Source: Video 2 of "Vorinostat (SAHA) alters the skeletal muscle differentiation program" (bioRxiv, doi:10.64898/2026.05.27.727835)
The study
The authors expose two muscle cell lines, mouse C2C12 and rat L6 myoblasts, to SAHA while they differentiate, and compare morphology, protein, RNA and histone acetylation with control cultures. Differentiating myoblasts can fuse into multinucleated myotubes.

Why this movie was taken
To record live, SAHA-treated C2C12 cells at day 6 of differentiation. Cells were grown on soft gelatin hydrogel and switched to low-serum differentiation medium at confluence. SAHA (1 µM) was started 48 h before differentiation and given every 48 h; medium was refreshed daily. One panel, transmitted light (probably phase contrast, as used for the paper's still images). No fluorescent marker is described; the blue tint is not described as a marker. 30 frames, 720 by 512 pixels. Frame interval, duration and scale are not given, and no clock or scale bar is visible.

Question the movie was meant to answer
What do SAHA-treated cells look like at this stage, and what movement, if any, occurs in the culture during the recording?

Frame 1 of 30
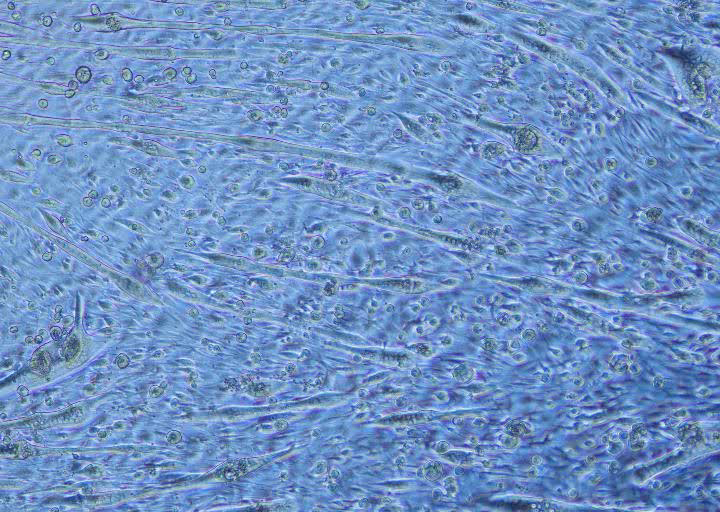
By day 6 this culture has built long muscle fibres above a bed of cells that have not visibly fused. C2C12 myoblasts deprived of serum normally leave the cell cycle, switch on MyoD- and myogenin-driven muscle genes, align and fuse through myomaker and myomerger. The resulting myotubes then assemble sarcomeres, and mature ones can twitch when calcium released from internal stores activates actin-myosin. HDACs restrain this programme by holding back MEF2 and MyoD, and SAHA blocks them. Timing matters in other work: in C2C12 cells the HDAC inhibitor butyrate enhanced myogenesis when given before differentiation, but impaired it and killed cells when kept in the differentiation medium (PMC8399199). SAHA here spans both periods.

Slender myotubes run roughly parallel for a large part of the field, several swelling into thicker segments. Some of these hold closely spaced dark bodies in a row, probably stacked nuclei, though without a nuclear stain I can't confirm that; they are too coarse to be sarcomeres. Between the tubes lies a dense, aligned layer of thin cells. Many round, refractile cells and granular clumps sit among them, probably loosely attached, dying or dead cells, which may reflect serum withdrawal, drug toxicity or both.

The treated cells have therefore formed myotubes, but one frame cannot show whether they contract, nor, without the control, what SAHA changed.

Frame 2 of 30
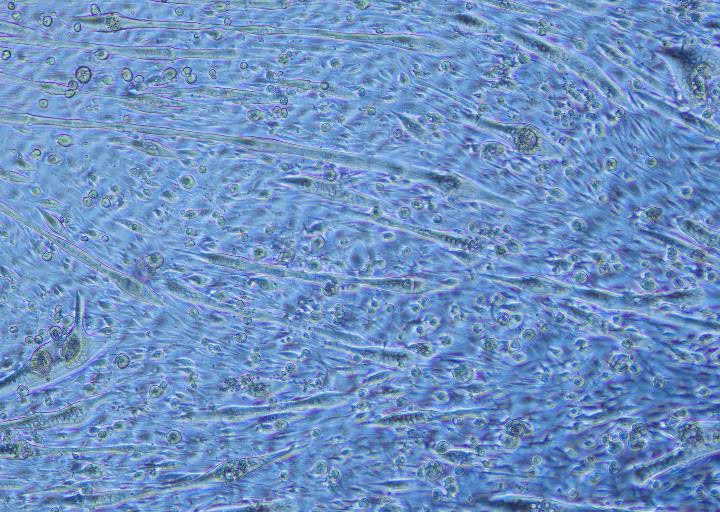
The long myotube contracts between these two frames. Its dark tip moves toward the fibre's middle while the stretch on the other side of the middle moves the opposite way to meet it, and the stretch between them shortens by about 1.5%. Two parts of one fibre converging cannot be stage drift, which would carry everything the same way, and cells far from the tube stay put. This is what actin-myosin sliding would produce, probably after calcium release from the sarcoplasmic reticulum, although no calcium reporter shows that step.

The tube with the banded swelling does the reverse: two stretches of it move apart, so it lengthens, probably relaxing from a contraction already under way in the first frame. Opposite changes in two tubes at once suggest that each is triggered separately. Round cells beside the long fibre's tip are carried a little way with it, so its force reaches its neighbours. The treated myotubes are therefore contracting without any described stimulus. The shifts are small enough to be missed by eye.

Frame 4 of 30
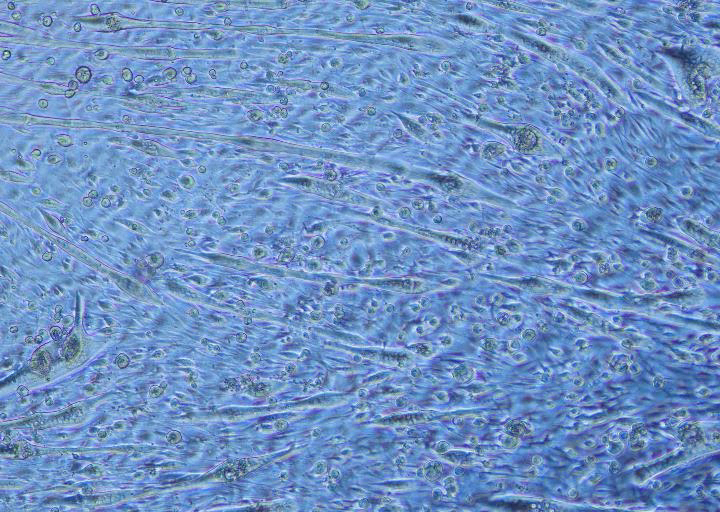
The long myotube holds its shortened state for one more frame and then relaxes. Its two sides, drawn together in the first two frames, move apart in the last, with the dark tip sliding outward again. Return along the same axis is what a contraction predicts and organelle transport does not: cross-bridges let go, probably as SERCA pumps return calcium to the store, and the stretched ends, neighbouring cells and soft gelatin pull the fibre back out.

The tube with the banded swelling shortens in small steps over the same frames, so it contracts as the long fibre lets go. In other work, mature skeletal fibres are not electrically coupled as heart cells are, which would explain such separate timing. The round cells and the tapered tube near the long fibre follow it slightly and return.

The thin cells between the tubes do not crawl, and no cell visibly fuses or detaches. Myoblast migration and fusion typically take many minutes to hours, so the recording probably spans a short time, though no frame interval is given.

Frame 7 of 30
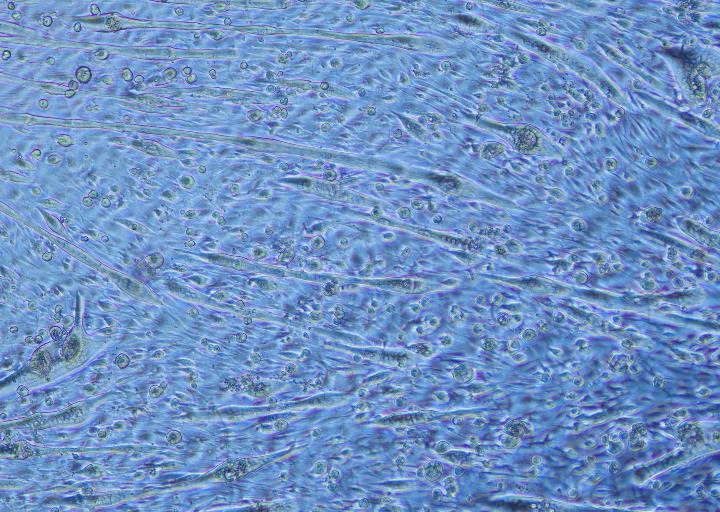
The long myotube finishes relaxing and then contracts again, completing a cycle. It is at its longest in the second of these four frames, and by the fourth its dark tip and the opposite stretch have again drawn together, shortening the middle of the fibre by about 2%. The build-up over two frames means that, at this sampling, the shortening is gradual rather than a single jump.

The tube with the banded swelling gives a briefer twitch. In the third frame its two sides converge sharply, and by the fourth they are fully apart again. It peaks before the long fibre does, and its shortening fits into one frame while the other's spans several, so the two differ in duration as well as timing. Differences in calcium release and removal, or in sarcomere maturity, could produce that, but nothing here reports them.

The round cell lying against the tapered tube shifts slightly with the long fibre, so it is being pulled passively. The other round cells and granular clumps keep their outlines, with no new blebbing or break-up to show active dying at this moment.

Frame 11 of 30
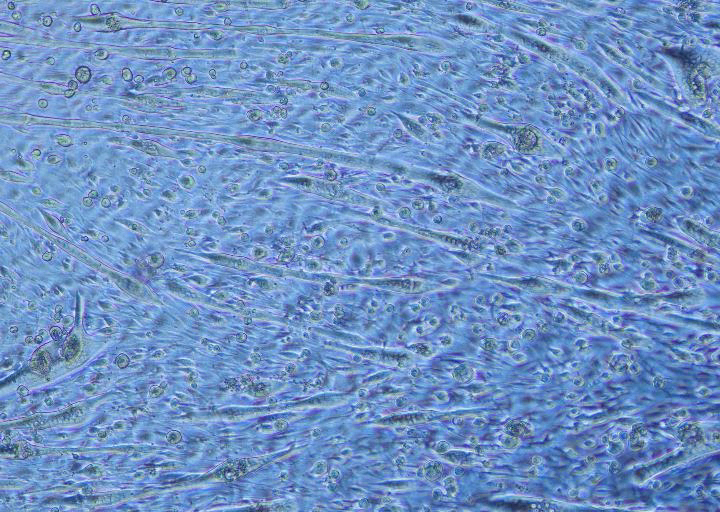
The long myotube reaches its shortest state early in this interval and then relaxes steadily over three frames. Its dark tip slides outward while the far side of the fibre moves away from it, until the whole excursion, nearly 3% of the central stretch, has been recovered. The contraction lasts several frames from onset to full relaxation, so the recording resolves its course.

The tube with the banded swelling keeps its own time. It shows a weak shortening near the start and a full one in the last frame, exactly when the long fibre is fully extended. A shared jolt of the dish or medium would move both together, so this mismatch supports two independently triggered fibres. In other work, mature skeletal fibres lack the electrical coupling that makes heart cells beat as one.

The spindle-shaped cell and round cells near the long fibre move with its tip by roughly a fifth to a third of its distance. They probably ride on the cell layer and soft gel, which spread the tube's force beyond its own membrane. Tubes in the far parts of the field show no such motion.

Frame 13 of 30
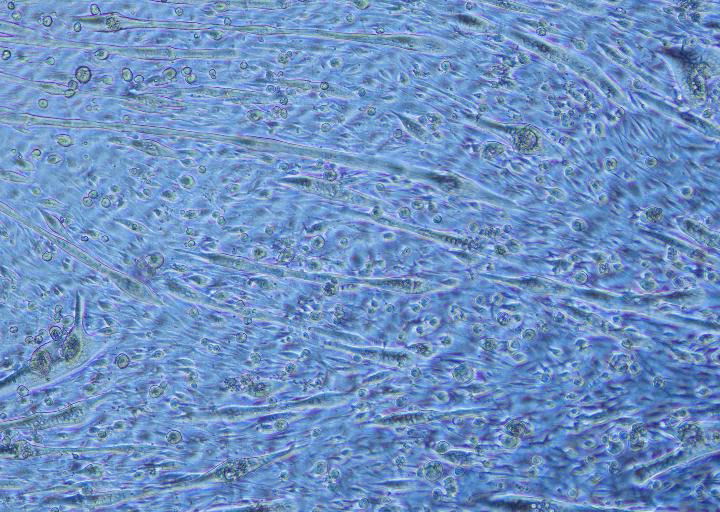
The long myotube starts another contraction in the last of these three frames. It stays extended in the first two, then its dark tip moves toward the fibre's middle while the stretch on the other side moves to meet it. The tip also loses its sharp granular detail in that frame. That softening alone would be weak evidence, because video compression softens some cells that do not move, but the converging displacement is independent of it. The likely cause is renewed calcium release engaging myosin on actin, though only the shortening itself is visible.

The tube with the banded swelling relaxes at once from its twitch, being fully extended in the second frame, and starts to shorten again in the third. Its shortening is over within a frame, too fast for this sampling to trace.

The pale taper beyond the long fibre's dark tip shifts less than the tip does, so the end is stretched as the middle shortens. The far attachment therefore appears to hold, turning the contraction into a pull on the end of the tube.

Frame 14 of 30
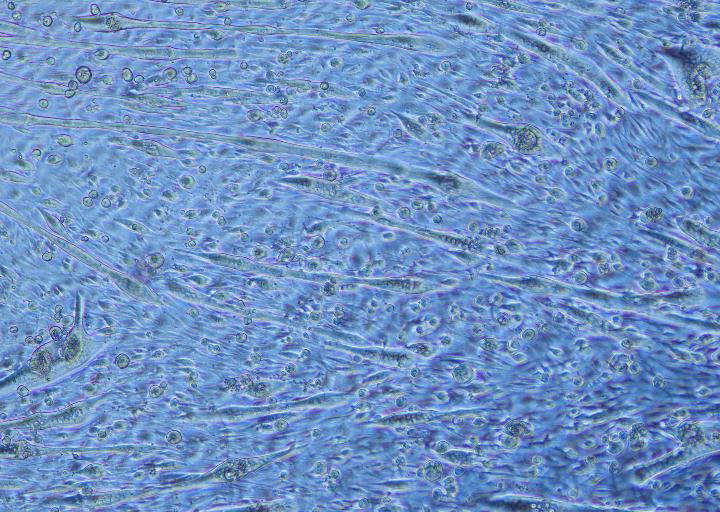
The long myotube goes on contracting, so the movement that began in the previous frame is confirmed. Its dark tip has travelled further toward the fibre's middle and the opposite stretch further toward the tip, taking the central shortening to about 2%. Fine texture changes across much of the field, including in cells that do not move, so texture is a poor guide here; the two-sided displacement is the sign of contraction.

The tube with the banded swelling shortens in the same frame. In earlier frames these two tubes peaked apart, so this overlap is probably chance between two separate rhythms rather than a signal passing between them. Spontaneous twitches of single tubes fit either membrane excitation or calcium release that starts inside the tube, and the frames cannot distinguish these.

The tapered tube below the long fibre is nudged sideways and along by its neighbour, with no shortening pattern of its own that I can detect. The fibre ending beside the large round cell moves only slightly, in step with the long tube, so it too is probably carried passively.

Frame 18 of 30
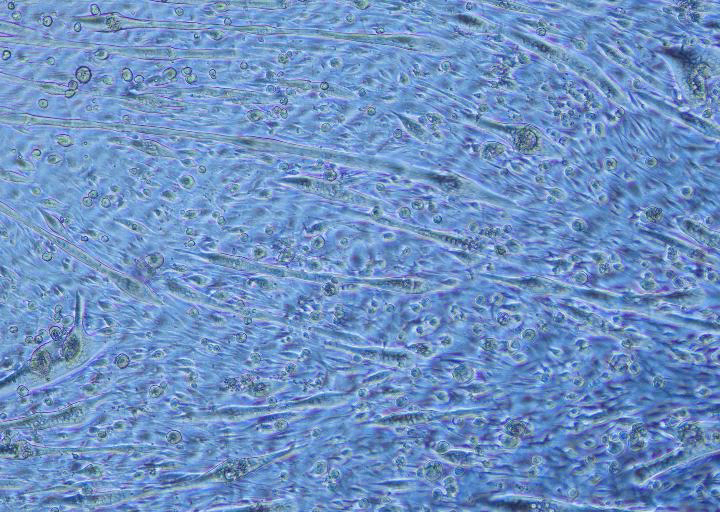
The long myotube reaches full shortening, holds it for two frames and then eases out again. The central stretch is compressed by nearly 3% at the hold, after which the dark tip and the opposite side move apart, without regaining full length by the last frame. A plateau like this suggests that tension is sustained, perhaps by calcium staying high or by fused activations, although an unsampled relaxation and repeat between frames would look similar.

The tube with the banded swelling relaxes completely while the long fibre is at its peak, makes a smaller shortening as the long fibre begins to let go, and relaxes once more. Its swelling moves along the axis toward the contracting stretch and back, so the row of dark bodies is carried with it. If these are nuclei, as I suspect, they are towed by the contracting cytoplasm here. Microtubule-based nuclear positioning is a different process and in other work takes hours.

The two tubes thus contract with different durations as well as different timing, while distant tubes remain still.

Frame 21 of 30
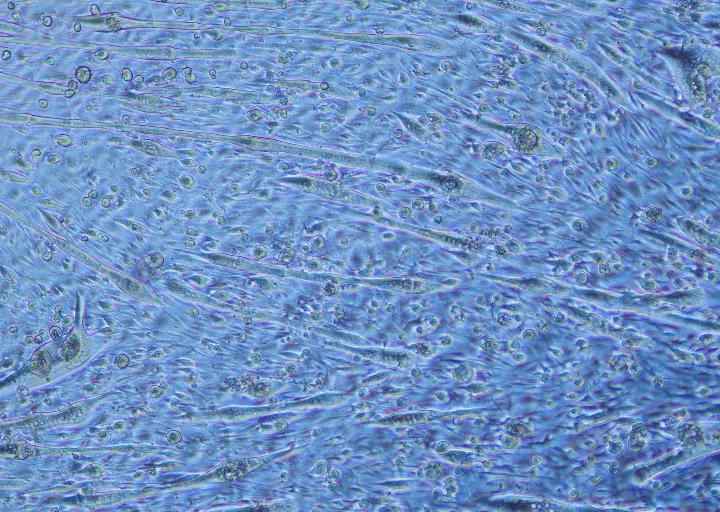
The long myotube contracts again and then relaxes abruptly. It is partly shortened in the first of these four frames and shorter still in the second. In the third its dark tip has slid outward, away from the fibre's middle, and the opposite stretch has moved the other way. The fibre stays fully extended in the last. The compact, granular look of the tip in those two frames therefore belongs to the relaxed state, although compression adds to the change in texture.

Earlier in the movie this fibre took several frames to relax; here nearly 3% of central length returns between two neighbouring frames. Either relaxation is faster this time or the frames are not evenly spaced, and without a clock I can't tell.

The tube with the banded swelling stays almost relaxed throughout, its longest quiet spell so far, so its twitching is irregular. Round cells near the long fibre spring outward with its tip, as expected if they sit on an elastic layer that the contraction had pulled in and then released. Tubes far away do not move.

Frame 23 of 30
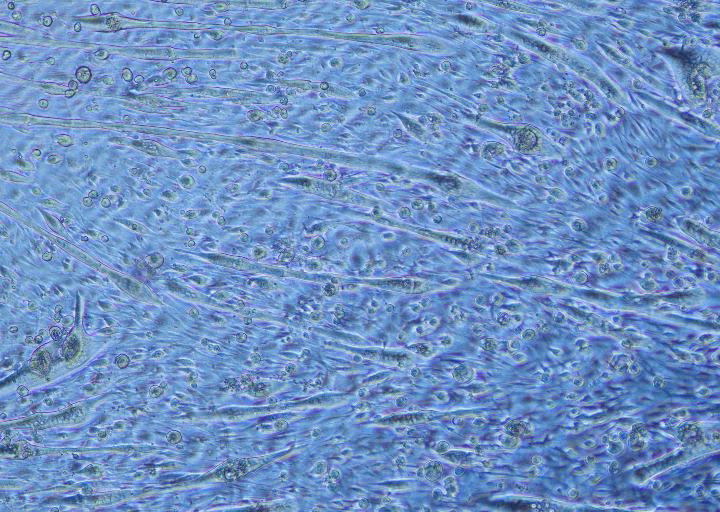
The long myotube rests for two frames and then contracts in the third. Its dark tip moves inward, toward the fibre's middle, and the pale gap behind it partly fills; on the other side of the middle the fibre moves to meet it. The outward slide seen before is thus reversed, so the movement is a repeating cycle of shortening and recoil. The likely sequence is calcium release, cross-bridge pulling and then elastic return, but only the mechanical part is visible.

The tube with the banded swelling breaks its quiet spell with a full twitch in the second frame, while the long fibre is still extended, and has largely relaxed by the third, when the long fibre shortens. One tube is finishing as the other starts. That order alone could suggest triggering between them, but their peaks fall in no fixed order over the movie so far, so independent excitation is more likely.

The spindle-shaped cell and the round cells beside the long fibre shift slightly with it, while distant cells hold still. The force is small but is passed into the surrounding layer.

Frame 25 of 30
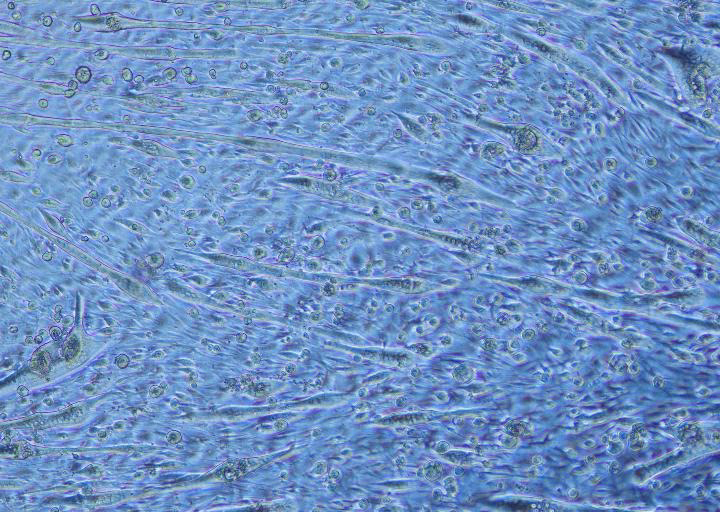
The long myotube stays contracted through this interval, easing very slightly in the second frame and tightening again in the third. Its dark tip regains some granular detail in the last frame, but it has not moved back outward, so this is a change in image texture and the fibre has not relaxed. Held shortening of this kind needs cross-bridges that keep cycling, which probably means that calcium has not yet been cleared from around the filaments, or that the tube has been triggered again before it could relax.

The tube with the banded swelling is nearly relaxed in the first two frames and gives a full twitch in the third, shortening its contracting stretch by about 3%. Both tubes are then short together, though by different routes: one has held for several frames and the other has just fired.

The round cells near the long fibre's tip remain displaced inward with it. They do not drift back, which fits an elastic layer under a maintained pull.

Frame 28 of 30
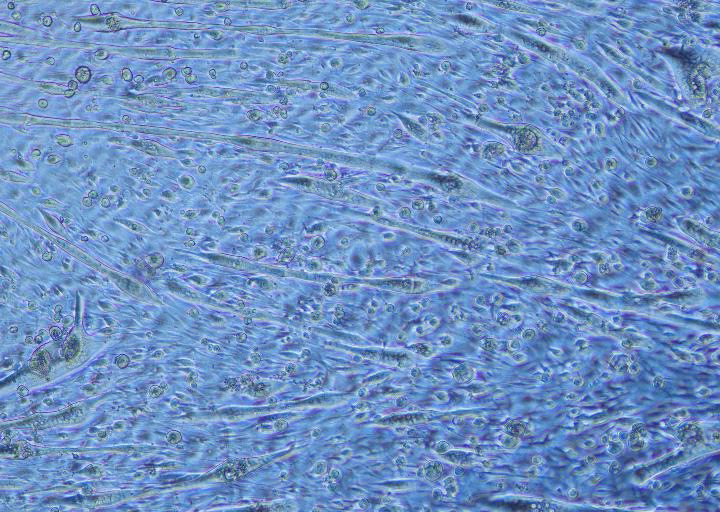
The long myotube holds its contraction for three frames and then relaxes completely in the last. Its central stretch is at its shortest in the second and third frames, nearly 3% below its extended length. Between the third and fourth the dark tip slides outward and the opposite stretch moves away from it. This is the largest single-step recoil so far, and it returns the fibre to the length it had after earlier relaxations. That full return shows a reversible contraction and excludes a tube slowly retracting or losing its grip.

The tube with the banded swelling relaxes immediately after its twitch, shortens weakly while the long fibre is held, and relaxes again. The two continue to act separately.

Both tubes stay attached at each pull. Their adhesions, probably integrin-based, hold while the soft gel and neighbouring cells yield. In other work, C2C12 tubes on soft gelatin survived for weeks and began strong spontaneous contractions after about 10 days (PMC7411013), so activity at day 6 is early beside that study. It cannot be credited to SAHA from this recording alone.

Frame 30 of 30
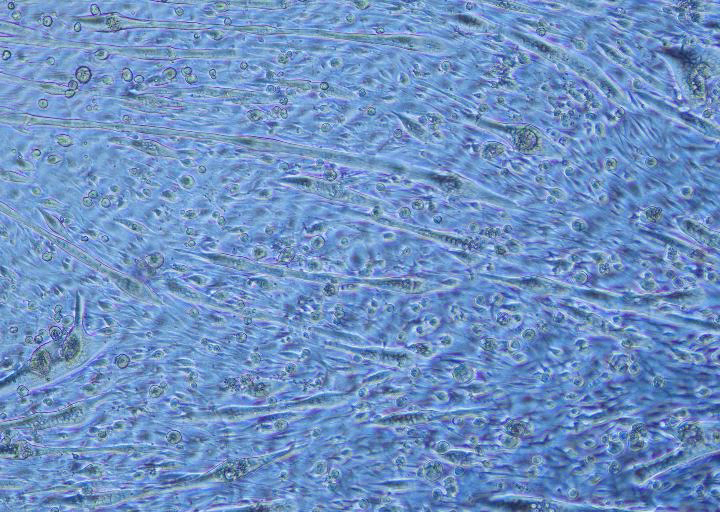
The long myotube begins another, weaker contraction as the recording ends. It is fully extended in the first of these frames, draws its dark tip and opposite stretch together by about half its usual excursion in the second, and eases a little in the third. The tube with the banded swelling stays relaxed for two frames and shortens in the last. Activity therefore continues to the end without wearing down the fibres or pulling them off the gel.

For the question asked, SAHA-treated C2C12 cells at day 6 include long, attached myotubes, some with rows of probable nuclei, above a dense layer of thin cells and many round, possibly dying ones. At least two tubes contract spontaneously and repeatedly, each on its own timing, and a third, cut off by the edge of the field, shifts back and forth in yet another pattern. Most other tubes are still or passively tugged. Differentiation has therefore reached working actin-myosin contraction under the drug in some fibres. No fusion, migration or detachment is visible. Calcium imaging would show what triggers each tube, and timed video would give the rates.

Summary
Cultured myoblasts deprived of serum leave the cell cycle, switch on muscle genes and fuse into myotubes, which build sarcomeres and can twitch when stored calcium is released. HDACs restrain this programme, and SAHA blocks them. Fusion came before the recording: from frame 1, long myotubes lie over a dense bed of thin cells, some with rows of probable nuclei, among many round, possibly dying cells. The tubes then contract. The long myotube with the dark tip shortens its central stretch by up to about 3%, its two sides converging, around frames 2-3, 7-9, 14-17, 19 and 23-27, and is extended at frames 5, 11-12, 20-22 and 28. The tube with the banded swelling gives briefer full twitches at frames 6, 11, 14, 22 and 25, with weaker ones between. The two rhythms are unrelated. Nearby cells are dragged slightly and distant ones stay still. No fusion, migration or detachment is visible. Real rates are unknown because no frame interval is given.

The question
Yes, for this field. At day 6 the SAHA-treated culture holds long, roughly parallel myotubes, some thickened, over unfused-looking cells and many round ones. The movement is spontaneous contraction of individual tubes: at least two shorten and recover repeatedly, and a third at the edge of the field moves back and forth on its own timing. The movements are small, best seen by comparing frames 5 with 8, 19 with 20, and 27 with 28 for the long tube, and 5, 6 and 7 for the banded one. Most other tubes are still or passively pulled. In the control movie the tubes are more densely packed and mostly still, with a few brief jerks that move nearly the whole field, strongest along some tubes. These are probably collective contractions, although a knock to the dish could contribute to the largest. One field of each cannot show that SAHA caused the difference.

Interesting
First, the long tube shortens in its middle while its ends are stretched, so its overall length changes far less than its central length. Stronger sarcomeres in the middle, working against fixed ends, could explain this. I am confident of the pattern and unsure of the cause. Calcium imaging with sarcomere staining of the same tube would separate local calcium release from uneven sarcomere assembly, and blebbistatin should abolish the motion.

Second, the two tubes differ in duration as well as timing: one holds its shortening for several frames and the other relaxes within about one. They may differ in calcium clearance or maturity, or the quick tube may be undersampled. My confidence in a biological cause is low to moderate. Faster, timed video with a calcium dye would test it. In other work the HDAC inhibitor trichostatin A increased C2C12 contraction and striation under electrical pacing (PMC5353687), so paced SAHA and control cultures would be a fair comparison.

Third, large, rounded, granular bodies sit at or beside some fibre ends. They may be retracted myotubes that lost adhesion, or dying cells stuck to healthy ones. My confidence is low. Membrane and nuclear dyes with caspase staining, on soft and stiff gels, would separate these.

